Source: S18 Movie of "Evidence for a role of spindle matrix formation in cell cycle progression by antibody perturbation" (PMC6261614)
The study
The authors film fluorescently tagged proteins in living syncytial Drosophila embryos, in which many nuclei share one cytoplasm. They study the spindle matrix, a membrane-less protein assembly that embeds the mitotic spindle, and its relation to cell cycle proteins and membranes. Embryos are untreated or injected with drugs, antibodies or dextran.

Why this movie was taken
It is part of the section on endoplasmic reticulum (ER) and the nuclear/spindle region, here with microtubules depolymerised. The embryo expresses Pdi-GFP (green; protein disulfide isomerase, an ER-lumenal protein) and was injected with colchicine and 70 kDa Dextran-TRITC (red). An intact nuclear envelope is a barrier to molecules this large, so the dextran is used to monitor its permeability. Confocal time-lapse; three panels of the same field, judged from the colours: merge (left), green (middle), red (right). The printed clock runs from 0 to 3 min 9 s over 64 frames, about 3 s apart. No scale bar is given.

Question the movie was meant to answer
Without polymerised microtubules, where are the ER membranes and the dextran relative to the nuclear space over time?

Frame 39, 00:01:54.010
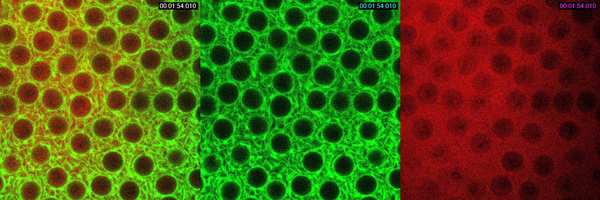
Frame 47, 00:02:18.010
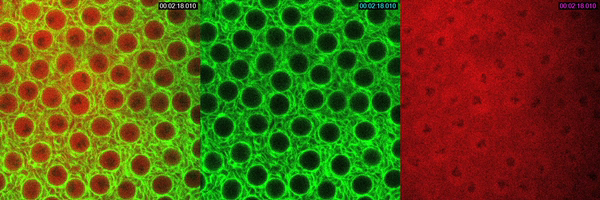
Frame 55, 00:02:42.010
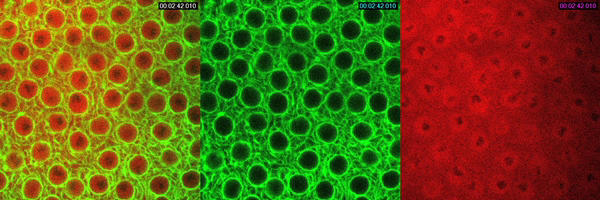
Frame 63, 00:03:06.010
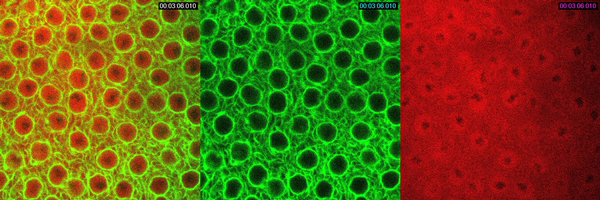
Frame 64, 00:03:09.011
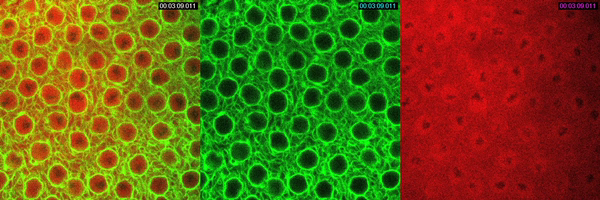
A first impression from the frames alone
The ER-bounded spaces shrink and become angular only after dextran has filled them. Seen: the spaces keep their round shape and size while 70 kDa dextran enters (about 1:15-2:06). They then lose about a fifth of their area by 3:06, and several become flattened or faceted while their rims stay sharp and brighten. If leakage alone collapsed a taut nucleus, shrinkage should begin as the barrier fails, so the delay suggests a second step. Inference: candidates are lamina disassembly removing stiffness, ER layers wrapping inward, or contraction of a non-microtubule matrix. Contraction of a matrix is reported in other colchicine work, but this order relative to permeability is not explained by the background.

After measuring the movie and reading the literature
Leaking mitotic nuclei shrink even without microtubules
In one fly embryo whose microtubules were removed, all 26 measured membrane-lined nuclear spaces lost about a quarter of their cross-section after their envelopes became leaky; the shrinking began before large molecules had finished flowing in, but most of it came afterwards.

What could not be tested comes first: the movie is a single plane with no lamin, actin or matrix marker, so volume and cause are open. It is one embryo.

As a fly nucleus enters mitosis its envelope leaks while ER stays around the former nuclear space. Here colchicine removed microtubules, Pdi-GFP marked ER and 70 kDa dextran reported the barrier. The first reader saw the spaces hold size while dextran entered, shrink afterwards, and suggested a second step.

The shrinkage is real: 26 of 26 in-focus spaces (35 tracked) fell, to a median 0.76 of their earlier area; rim-peak radius agrees at 0.73. A focus jump at frame 13 also cuts area but blurs edges, whereas the late fall sharpens them. Interior green also rises, so some shift in depth is not excluded. Bulk field contraction explains only part. Angularity is weak: 8 of 26 clearly lose circularity.

The order is softer than claimed. Spaces swell slightly during early leakage, peak about 3 s before half-fill, and break downward 14 s after it, about 10 s before 90% fill; 25 of 26 are already 2% down before fill reaches 0.9. Yet only about 5-6 of 25 percentage points are lost when filling completes, and the later loss is roughly twice as fast (a check medians). A second process is therefore neither shown nor excluded. I do not rely on the equal-rates figure in a check, whose early window is short and beside a focus jump.

Other movies agree on shrinkage. With colchicine, the Ran domain (S10, n=20) is flat until free tubulin enters, then falls to a median ratio of 0.82, though unevenly (0.68-1.00). Cyclin B domains in S7 fall too, but later and noisily, which goes against a prompt onset. With microtubules (S17, n=27), the Pdi-bounded space falls from 209 to 168 px as tubulin enters, then to about 140, the last step perhaps partly focus. Shrinkage at envelope breakdown without a spindle is thus the supported part; pressure loss and lamina softening are inferred.

In the passages and figures opened (Fig 9, S1 Fig, Fig 6) the source paper reports dextran entry and ER exclusion, not shrinkage. The nearest paper, PMC9671068, already reports reduced ER exclusion area at breakdown in these embryos, attributed to polar indentation. What remains new is the fall without microtubules and its timing against dextran. Interest is low to moderate.

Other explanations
1. A distinct later step by contraction of the spindle matrix: about 10%. For: faster loss after filling; matrix contraction is reported when colchicine is given just before metaphase. Against: given before prophase, as is likely here, the matrix is described as static; onset precedes full dextran entry. No matrix marker.
2. Actomyosin contraction on envelope remnants, as in human cells: about 10%. For: microtubule-independent, minutes long. Against: no actin marker; Cytochalasin D left ER distribution looking normal in fly embryos, area not measured there.
3. Focus shift or lengthening in depth at constant volume: about 10%. For: single plane, focus jumps at frames 10-13 and 41-45, interior brightening. Against: edges sharpen as area falls; 26 of 26 shrink; other movies also fall.
4. Bulk contraction of the cortex as main cause: about 5%. About 8% areal strain is too small and stops while shrinkage continues.

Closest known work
Nearest: PMC9671068 (passages opened). Drosophila syncytial embryos: ER exclusion area falls at NEBD, a transient contraction of the ER. Same compartment and stage. Differs: microtubules present, perimeter unchanged, attributed to polar indentation, no dextran timing. Left as new: the fall without microtubules and its timing against 70 kDa entry.
PMC6932760 (passages opened): colchicine in Rtnl1-GFP fly embryos; ER gathers at the nuclear periphery, then clumps. No area or permeability timing in the passages read.
PMC6634967 (passages opened): human cells; chromosome scattering volume and actin shell shrink after NEBD, the former also in nocodazole. Different organism and readout.
PMC4114980 (passages opened): matrix contracts if colchicine comes before metaphase, static if before prophase. No ER timing in those passages.
PMC4331435 (passages opened): ER rearrangement at NEB; no shrinkage in the passages read.

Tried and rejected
Strict order (no shrinkage until full): rejected in 25 of 26 by the 2% test and by break fits. My own equal-rates test is withdrawn: its early window is too short and next to a focus jump, and the wider medians show faster loss after filling. Focus: tested with the movie's own defocus event, but volume stays unknown. Bulk field contraction as sole cause: too small. First S17 segmentation lost spaces and overstated the fall; replaced. S7: Cyclin B domain stays near 530-550 px through the dextran rise, then falls to 398 by frame 116 while fading; not aligned per nucleus, and it goes against a prompt onset. S6 has no barrier marker and kinetochore signal may bias it. S13 viewed only.

